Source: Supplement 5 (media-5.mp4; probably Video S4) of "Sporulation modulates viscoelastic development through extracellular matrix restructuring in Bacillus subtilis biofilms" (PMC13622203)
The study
The authors grow biofilms on MSgg agar at 30°C for 24 or 72 h and compare wild type with mutants lacking spores (ΔPs), poly-γ-glutamic acid (ΔpgsB) or exopolysaccharide (ΔepsA-O), mainly by rheometry.

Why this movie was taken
It appears to belong to a set of stereo microscope videos giving a qualitative test of material properties, in which biomass is displaced with the bottom of a 1.5 mL microcentrifuge tube. The label reads ΔepsA-O, the exopolysaccharide knockout, which can still make spores. One greyscale panel, with no fluorescent marker described; brightness probably reflects reflected light. The printed clock runs from 00:00:00 to 00:03:12, probably h:min:s, about 1 s per frame. Scale bar 1 mm. Not stated: the biofilm's age, when the tube touches it, and which outlines in the frames are biofilm and which, if any, are the tube.

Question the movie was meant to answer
How does a biofilm of this strain respond, during and after contact, when it is mechanically disturbed?

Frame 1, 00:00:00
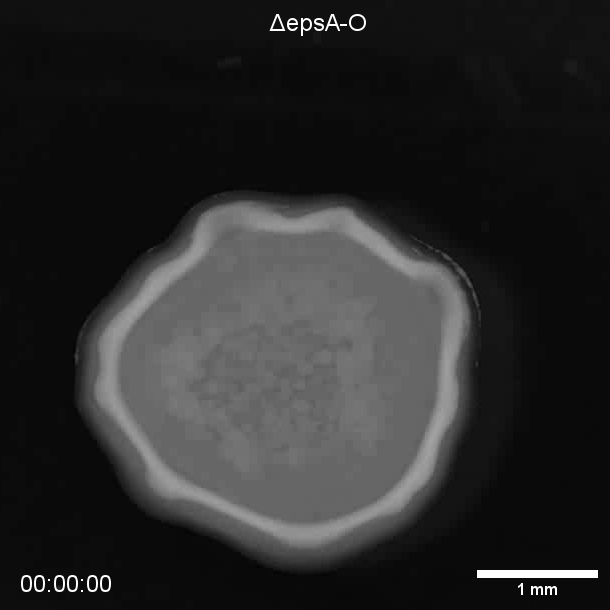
This colony is a community of *B. subtilis* cells lying on nutrient agar and lacking the epsA-O operon, so its cells cannot make the exopolysaccharide that normally binds them together. In other work, that polymer makes the biofilm elastic and turns it into a gel that survives immersion in water, while the strongly hydrated poly-γ-glutamic acid draws water in and swells the colony (PMC12934947). This strain should still be able to make poly-γ-glutamic acid, matrix proteins and spores, which could act as rigid filler. Pushing the biomass will test whether these remaining components give a solid that springs back or tears, or a viscous mass that flows and stays deformed.

The colony appears intact and undisturbed, about 3.3 mm across, with no recognisable tube or displaced biomass. Its interior lacks a raised wrinkle network, which matches the thick, smooth, glistening, droplet-like colonies that epsA-O mutants form in that work, although a young colony could also be smooth. The bright band running about 0.3 mm inside the gently lobed margin is probably lamp light mirrored by the sloping shoulder of a wet dome. The mottled centre may be the older, inoculated region; reflected light alone cannot show cell density or sporulation. Nothing mechanical can be concluded yet.

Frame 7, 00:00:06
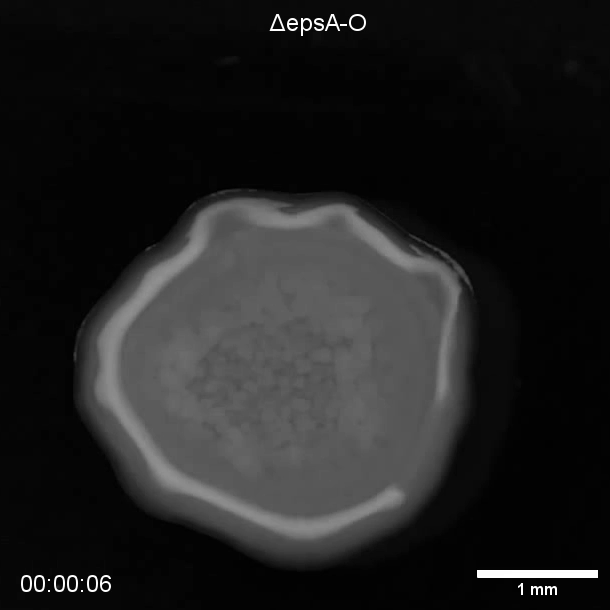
The colony has not yet deformed. For the first five seconds it is unchanged, and at 00:00:06 its outer margin and the mottled pattern of its centre are still in place, so no biomass has visibly been pushed, torn or made to flow. What changes is the lighting: the bright band vanishes along one stretch of the margin and thins beside it as the whole colony dims, probably because the approaching tube or hand blocks part of the lamp.

This supports my reading that the band is lamp light mirrored from a sloping shoulder. Its smooth, unbroken course before the shading suggests a glossy, probably moist surface that curves down from a flatter top. Hydrated poly-γ-glutamic acid could contribute to that wet finish, but the frames cannot identify it. The gap in the band is therefore not evidence of a broken matrix.

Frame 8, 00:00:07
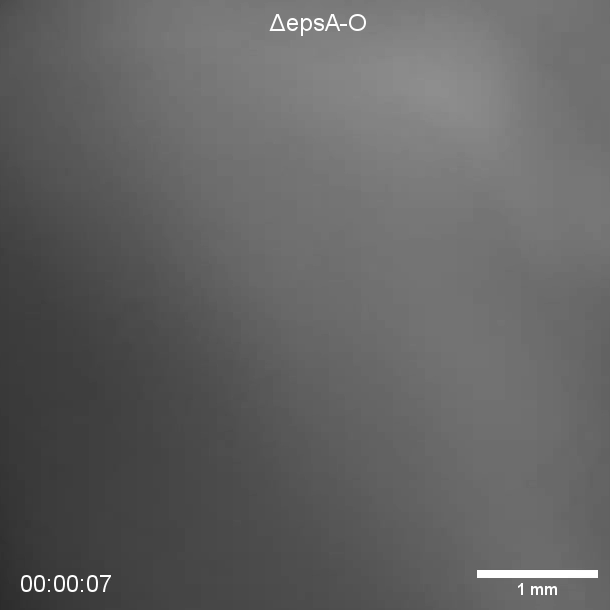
The colony's response is hidden at this moment: within one second an out-of-focus object, probably the microcentrifuge tube or the hand holding it, comes between the lens and the biomass, and neither the margin nor the mottled centre can be seen. This supports the earlier reading that the dimming at 00:00:06 was a shadow from something approaching rather than a change in the colony. The blur suggests that the part in view lies well above the focal plane, but whether the tip already touches the cells cannot be told.

The view at 00:00:06 is therefore the last undeformed reference. The blocked view matters mechanically, because any elastic part of the matrix could stretch and recoil within a second or so and go unseen, whereas viscous flow or a tear would leave a displaced margin or a lasting furrow once the view clears.

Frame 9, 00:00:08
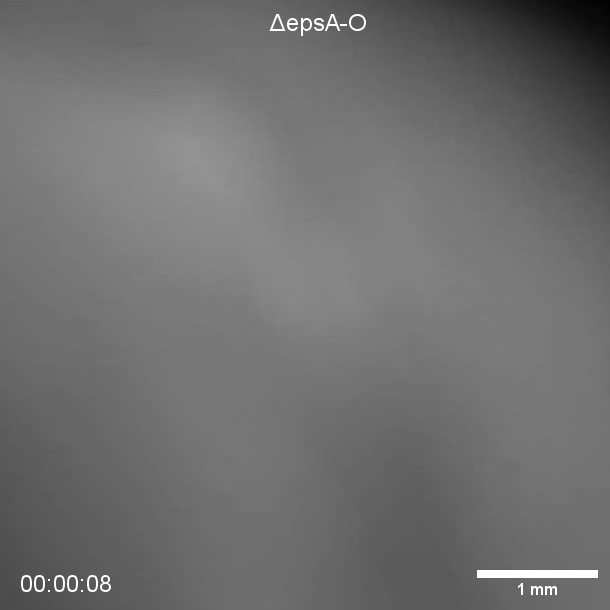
The colony's response is still hidden: no margin or mottled centre can be made out, so this second gives no evidence that the biomass has stretched, torn or flowed. The object above it is moving rather than resting, since its blurred highlights shift together across the view by about 2 mm in apparent distance, more than half the colony's width. It remains strongly out of focus, so the visible part probably lies well above the cells. The movement could be the experimenter still positioning the tube, or a hidden tip already dragging through the biomass.

If the tip is already in contact, a sweep this fast would load the matrix within a second, giving hydrated poly-γ-glutamic acid and any protein fibres little time to relax. In other viscoelastic materials, such fast loading brings out the elastic, solid-like side, while slow flow shows later. That remains a guess until the colony reappears.

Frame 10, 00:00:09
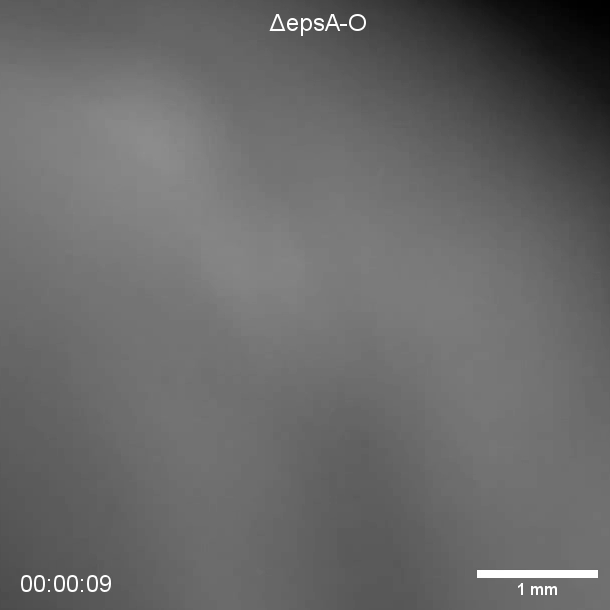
[clock 00:00:09] The colony is still hidden, with no margin or mottled centre visible, so whether its matrix is being loaded remains unknown. The object above it has slowed: its blurred highlights keep their arrangement and drift together by only about 0.4–0.5 mm in apparent distance, against about 2 mm in the previous second. The darkening at one side fits the object's edge moving further into view, and says nothing about the cells.

The slowing could mean the experimenter is steadying the tube before contact, or that a hidden tip is now pushing more gently. If the tip is already in the biomass, slower loading would give hydrated poly-γ-glutamic acid and loosely held cells more time to rearrange and flow, so the fast, elastic-weighted loading I suggested at 00:00:08 would no longer apply. The object is far out of focus, so its apparent speed is only a rough guide to how fast any tip moves at the colony surface.

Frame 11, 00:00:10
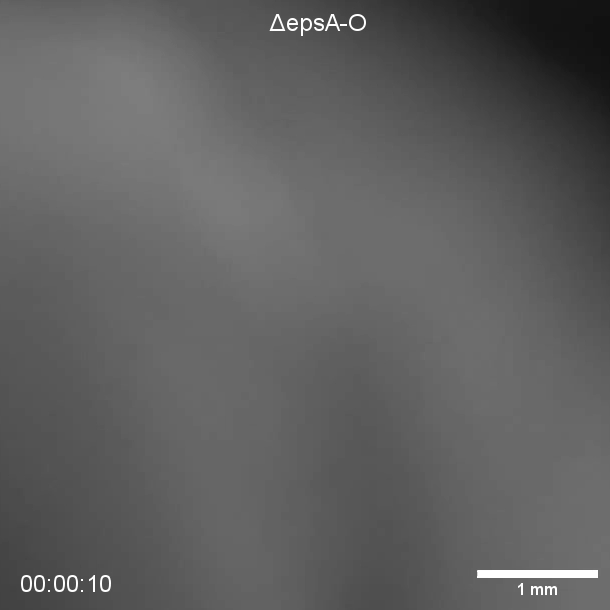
The colony is still out of sight at 00:00:10, with neither margin nor mottled centre visible, so this second shows nothing about whether its matrix is stretching, yielding or untouched. The blurred object above it, probably the tube or hand, dims slightly and drifts by another 0.5 mm or so in apparent distance, about the same pace as in the previous second. That continued drift slightly weakens my suggestion that the experimenter was steadying the tube before contact, but does not show that the tip is touching cells.

The colony has now been hidden since 00:00:07, so any stretch and recoil within these few seconds would be missed. Slower recovery may still be caught: in many other biofilms, stress relaxes over minutes, and about three minutes of recording remain. If this matrix, without its exopolysaccharide, has been pushed, gradual creep or levelling could still show once the view clears.

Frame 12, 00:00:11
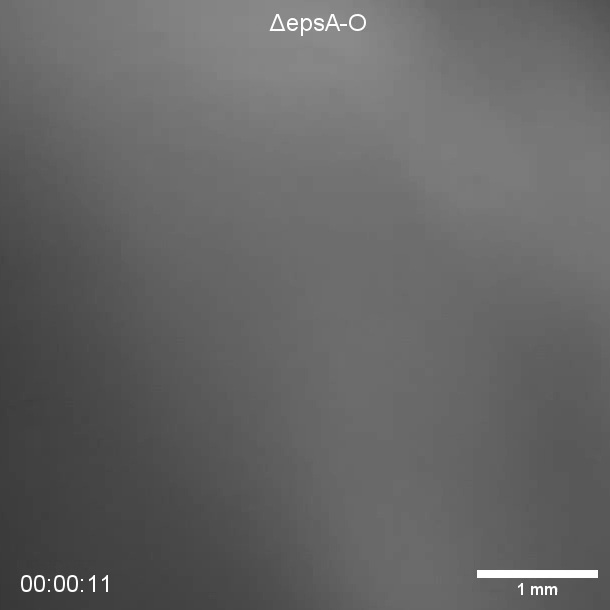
The colony is still hidden at 00:00:11, with no margin or mottled centre visible, so there is no evidence yet that its biomass has stretched, yielded or flowed. The blurred object above it, probably the tube or hand, now reverses: its light and dark patches jump back by roughly 1.5 mm in apparent distance, opposite to the fast sweep at 00:00:08, and come close to the arrangement first seen at 00:00:07. The steady slow push I considered at 00:00:09 therefore does not continue. The return could be the experimenter lifting or drawing back the tube after one stroke, or only repositioning it above untouched cells.

If the tip is in contact, the matrix is being loaded in more than one direction, perhaps over several strokes. In many soft biological gels, repeated shear breaks weak bonds faster than they re-form. Any deformation seen later could then reflect accumulated softening of the remaining poly-γ-glutamic acid and protein network, rather than its response to a single push.

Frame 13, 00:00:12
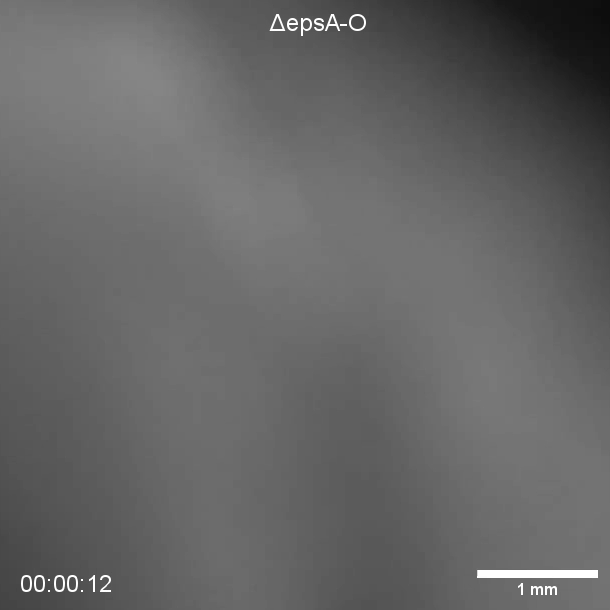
The colony is still hidden at 00:00:12, with no margin or mottled centre visible, so nothing yet shows its matrix stretching, yielding or recovering. The blurred object above it, probably the tube or hand, reverses again and sweeps about 1.5 mm forward in apparent distance, along the same line as at 00:00:08. It ends close to where it stood then, and the dark zone at its edge comes back into view. The motion is therefore back and forth, as if a second stroke were repeating the first.

A stroke this long is about half the colony's 3.3 mm width. If a tip in the biomass moved as far, it would strain the matrix well past the small deformations from which soft gels usually spring back, and should leave a furrow or heaped cells. An intact margin on reappearance would instead favour repositioning or withdrawal without contact.

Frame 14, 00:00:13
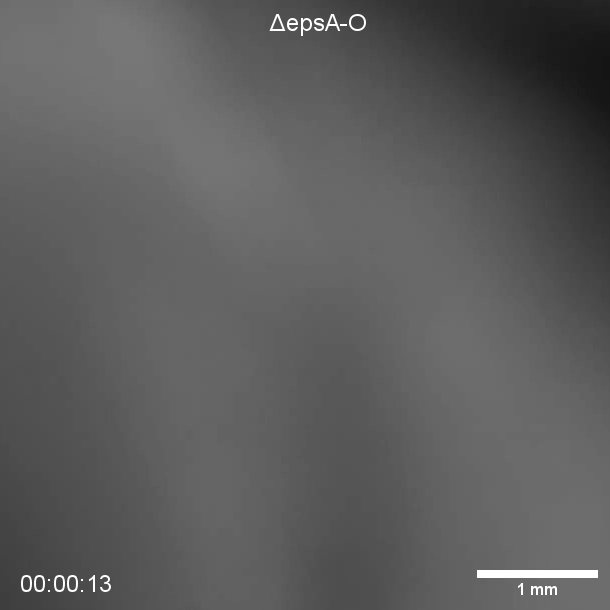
The colony stays hidden at 00:00:13, with neither margin nor mottled centre visible, so there is still no evidence that its matrix has stretched, yielded or been touched. The blurred object above it, probably the tube or hand, slows again: its light and dark patches shift together by only about 0.3 mm in apparent distance, against roughly 1.5 mm in each of the two previous seconds. The slow drift after a fast forward sweep repeats what happened at 00:00:09 and 00:00:10, which strengthens the impression of two similar strokes.

If a tip is in the biomass, this pause would let stress stored during the faster stroke begin to relax, as hydrated poly-γ-glutamic acid chains and loosely bound cells slide past one another. A pause above untouched cells would look the same, so only the colony's reappearance can separate them.

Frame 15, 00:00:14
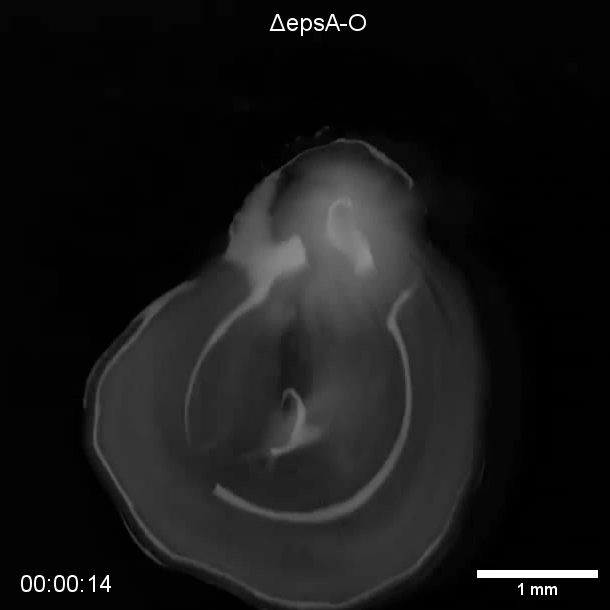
The colony has yielded and now holds a large deformation. A rounded lobe of biomass about 1.6 mm wide bulges roughly 1 mm from one side, still joined to the colony by a broad neck. Behind it, smooth curved highlights open toward the lobe and probably outline a hollow pressed by the rounded tube bottom, with cells pushed forward and heaped. Contact therefore occurred within the hidden interval, ruling out the untouched-colony alternative I had kept open.

The disturbance also reaches biomass the tube probably did not touch. The outline opposite the lobe is largely intact, but the mirrored band there now runs only about 0.1 mm from the edge, against about 0.3 mm before, and the mottled centre is gone. The dome's surface has therefore been reshaped all round, probably because loosely bound cells and hydrated matrix drained toward the hollow and left a flatter top with a steep edge.

The lobe stays continuous, with only small specks beyond its tip. This suggests a soft, cohesive material that flows past its yield point rather than a brittle one that shatters. Without exopolysaccharide, poly-γ-glutamic acid and protein fibres may still hold cells together while letting them slide. The scene is still in shadow, but no instrument is recognisable, so the tube has probably withdrawn. Fast recoil may have been missed.

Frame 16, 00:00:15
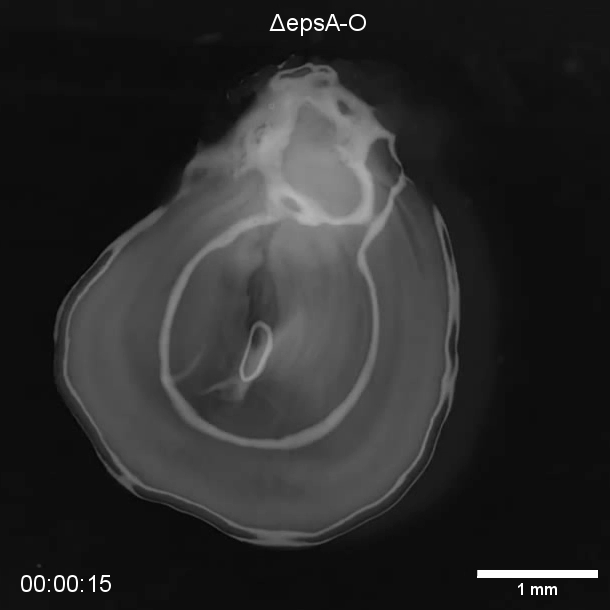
The deformed colony keeps its hollow and heap but is already relaxing. The heap's tip, the hollow and the far margin all move together by about 0.65 mm, so the plate was probably shifted, yet the mirrored ring on the hollow's wall is narrower by roughly 0.05–0.1 mm at matching levels. Returning light may account for part of that. The direction fits a hollow becoming shallower as soft biomass flows back, with no sign of a large elastic rebound.

Returning light also closes the mirrored band into a ring about 1.75 mm across. The hollow therefore has a smooth, wet, continuous surface, consistent with cells sliding within a hydrated matrix; the gap seen a second ago came from shading. With the agar as bright as before the push, the undisturbed annulus is about a quarter to a third dimmer than the original colony, as expected if biomass drained from it into the heap. The bright part of the heap tapers to a ragged tip with small pits, perhaps folds where biomass was gathered up. A dim skirt with a rounded edge surrounds it, so its foot is broader than the bright part suggests.

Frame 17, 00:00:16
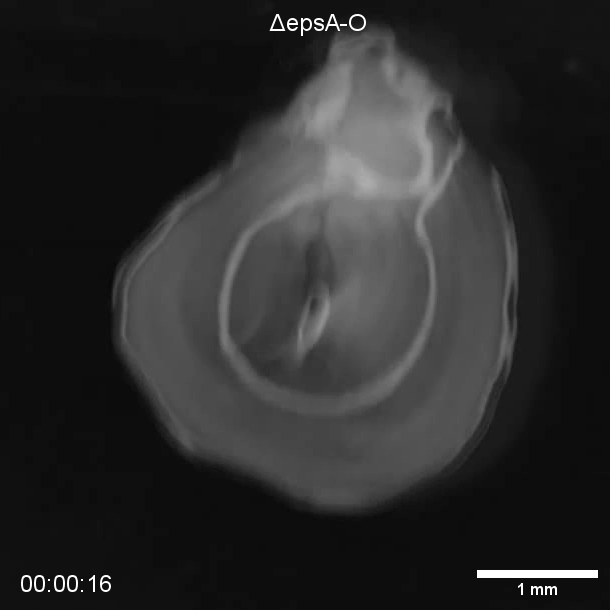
The deformed colony relaxes a little further while keeping its new shape. Its margins, the hollow and the pushed-up heap all shift together by about 0.5 mm, so the plate is still being moved. The colony stays close to 3.35 mm wide, but the widest part of the hollow's mirrored ring shrinks from about 1.74 to 1.71 mm. That step is small and the frame is blurred by motion, so it supports continued inward flow without proving it. A rebound of more than about 0.05 mm is excluded.

A dark streak runs along the hollow's floor toward the heap and travels with the colony, so it is probably a real groove where the push thinned the biomass, perhaps almost to the agar. This narrows my note at 00:00:15: the rim looks smooth and continuous, but the floor may not be. The heap's small pits are harder to see, but blur prevents reading that as closure.

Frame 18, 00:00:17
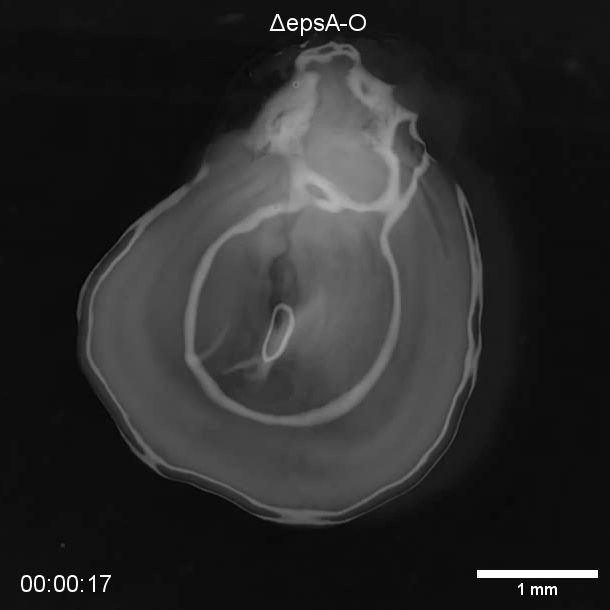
The displaced biomass is visibly relaxing about three seconds after reappearing. The whole colony shifts by about 0.3 mm and stays close to 3.35 mm wide, but the mirrored ring on the hollow's wall is now about 1.70 mm at its widest, roughly 0.04 mm less than at 00:00:15, and its heap-side edge has moved inward by about 0.08 mm. The heap's bright flanks are simpler too: small pits and a bright patch beside its neck have faded, and a dimple on one flank has narrowed. The matrix left without exopolysaccharide, probably poly-γ-glutamic acid and protein fibres, therefore flows within seconds on steep, small-scale relief, while the heap as a whole stays up.

Sharper focus shows smooth closed loops of mirrored light at the heap's foot and at the end of the floor groove, so some of the apparent pits are probably wet dimples or bumps rather than gaps. Faint streaks fan from the heap into its flank, probably creases where the push dragged neighbouring biomass. The groove persists, so nearby cells have not yet flowed back to fill it.

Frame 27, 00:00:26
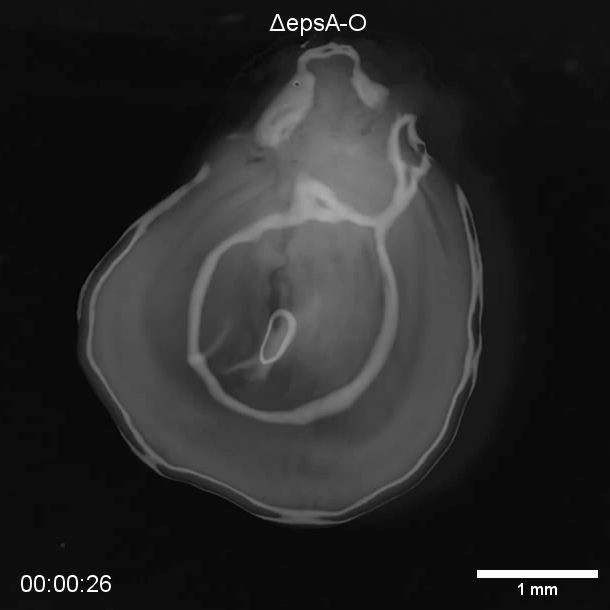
The displaced biomass keeps relaxing: over nine seconds its surface flows and smooths, while the tip of the heap and the outer margin stay in place. The heap's rough flanks become even and the small dimple on one flank disappears. The floor groove shortens and fades, and the hollow's mirrored ring tightens gradually from about 1.70 to 1.62 mm, with its heap-side edge moving inward by 0.08–0.09 mm. Because the plate is now still, these are real changes in surface slope, consistent with the hollow becoming shallower, though depth cannot be measured.

The biomass itself also moves. Faint matte mottling on the heap above the hollow, which does not depend on mirrored light, drifts about 0.02 mm toward the hollow. Fine relief fading before the large heap suggests viscous levelling, probably driven by surface tension and weight, as hydrated poly-γ-glutamic acid and loosely linked cells rearrange. Delayed elastic recovery could contribute to the inward movement. The rate falls within these seconds, so the groove and rim that looked almost fixed from one second to the next were already in slow flow, although a weak yield stress could still help support the heap.

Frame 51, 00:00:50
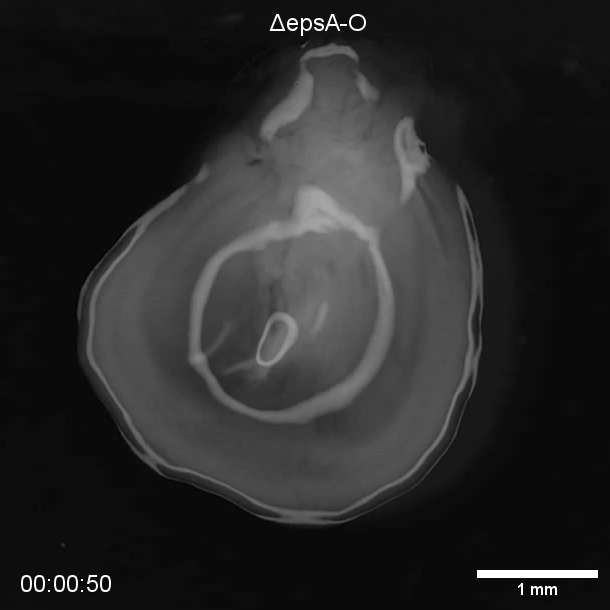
The displaced biomass keeps levelling, but more slowly. The hollow's mirrored rim moves inward by 0.05–0.09 mm on its heap side in 24 s, about what it did in the previous nine. One neighbouring flank also creeps in by 0.04–0.05 mm, while the wall opposite the heap moves by 0.015 mm or less. A dark pit at the heap's base and the matte mottling beside it drift 0.014–0.02 mm the same way, so cells and matrix are themselves creeping back into the hollow, mainly from the heap where the slope is steepest.

The floor groove fades further and the small closed loop at its end widens slightly, as expected if the floor is becoming flatter. From about 00:00:41 a new thin mirrored streak appears beside that loop and grows to about 0.25 mm long, so another part of the floor has just reached the tilt that reflects the lamp. The bright link from rim to heap flank thins and breaks between about 00:00:34 and 00:00:38, yet the biomass beneath stays continuous, so this is smoothing, not tearing. The pocket on that flank also narrows.

The heap's tip and the outer margin do not measurably move. The slowdown fits viscous levelling as slopes relax, but delayed elastic recovery or a weak yield stress could also produce it.

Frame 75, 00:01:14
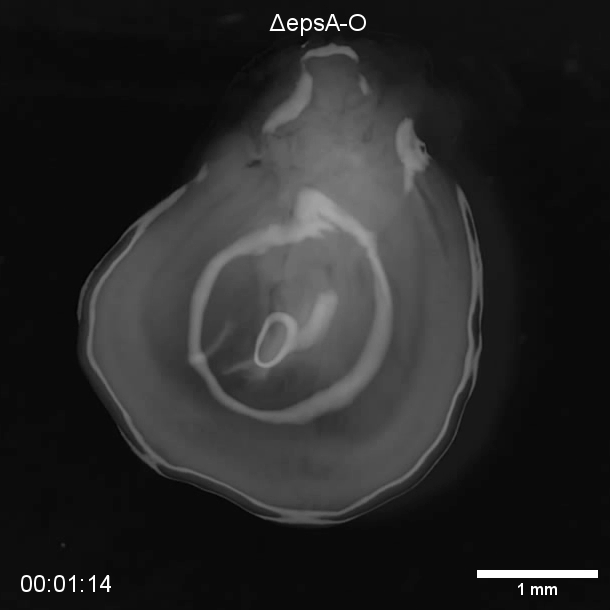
The colony is still relaxing, and the clearest change is now on the hollow's floor. A thin mirrored streak there grows steadily from about 0.25 to 0.4–0.5 mm long, roughly doubles in width, and reaches the neighbouring loop. A mirrored patch spreads when more of a surface comes to share nearly the same tilt, so this part of the floor is probably losing curvature as hydrated matrix and loosely linked cells flow in. Fluid seeping from the matrix or agar could also smooth it.

The hollow's rim shifts inward by only about 0.02 mm on its heap side and the flank nearest the streak. The pit and mottling near the heap's foot drift another 0.01 mm toward the hollow, so biomass is still moving with the surface. The pocket beside the heap almost disappears as its highlight fills in. The heap's tip and outer margin stay put. This refines my 00:00:50 note: relaxation extends beyond the slope between heap and hollow. Gentle slopes still changing a minute after contact favour slow viscous flow over complete arrest by a yield stress, although delayed elastic recovery remains possible.

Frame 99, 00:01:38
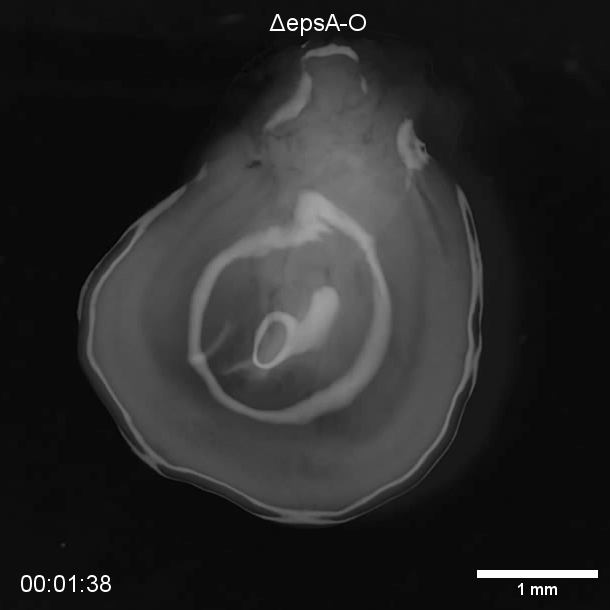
The colony is still levelling slowly, mainly on the hollow's floor. The mirrored streak there widens gradually from about 0.15 to 0.2 mm but hardly lengthens, and its junction with the neighbouring loop broadens. This part of the floor is therefore still losing curvature, probably as hydrated matrix and loosely linked cells creep, although seeping fluid could contribute. The rim beside the heap shifts inward by 0.01–0.02 mm, and the bright patches on both heap flanks shrink markedly, so the heap's slopes are easing as well.

The heap's tip and the outer margin hold still. The dark pit at the heap's base keeps its form, about 0.1 mm across, but not its place: it drifts roughly 0.006 mm toward the hollow, carried by the biomass around it. A simple liquid driven by surface tension should erase a small open dimple quickly, so the pit is more likely embedded debris or a trapped gap, or it lies in a locally stiffer patch. The jagged edge of one flank also survives. These features hint at an uneven material, perhaps with a weak yield stress, but the continuing creep shows that the biomass around them has not locked.

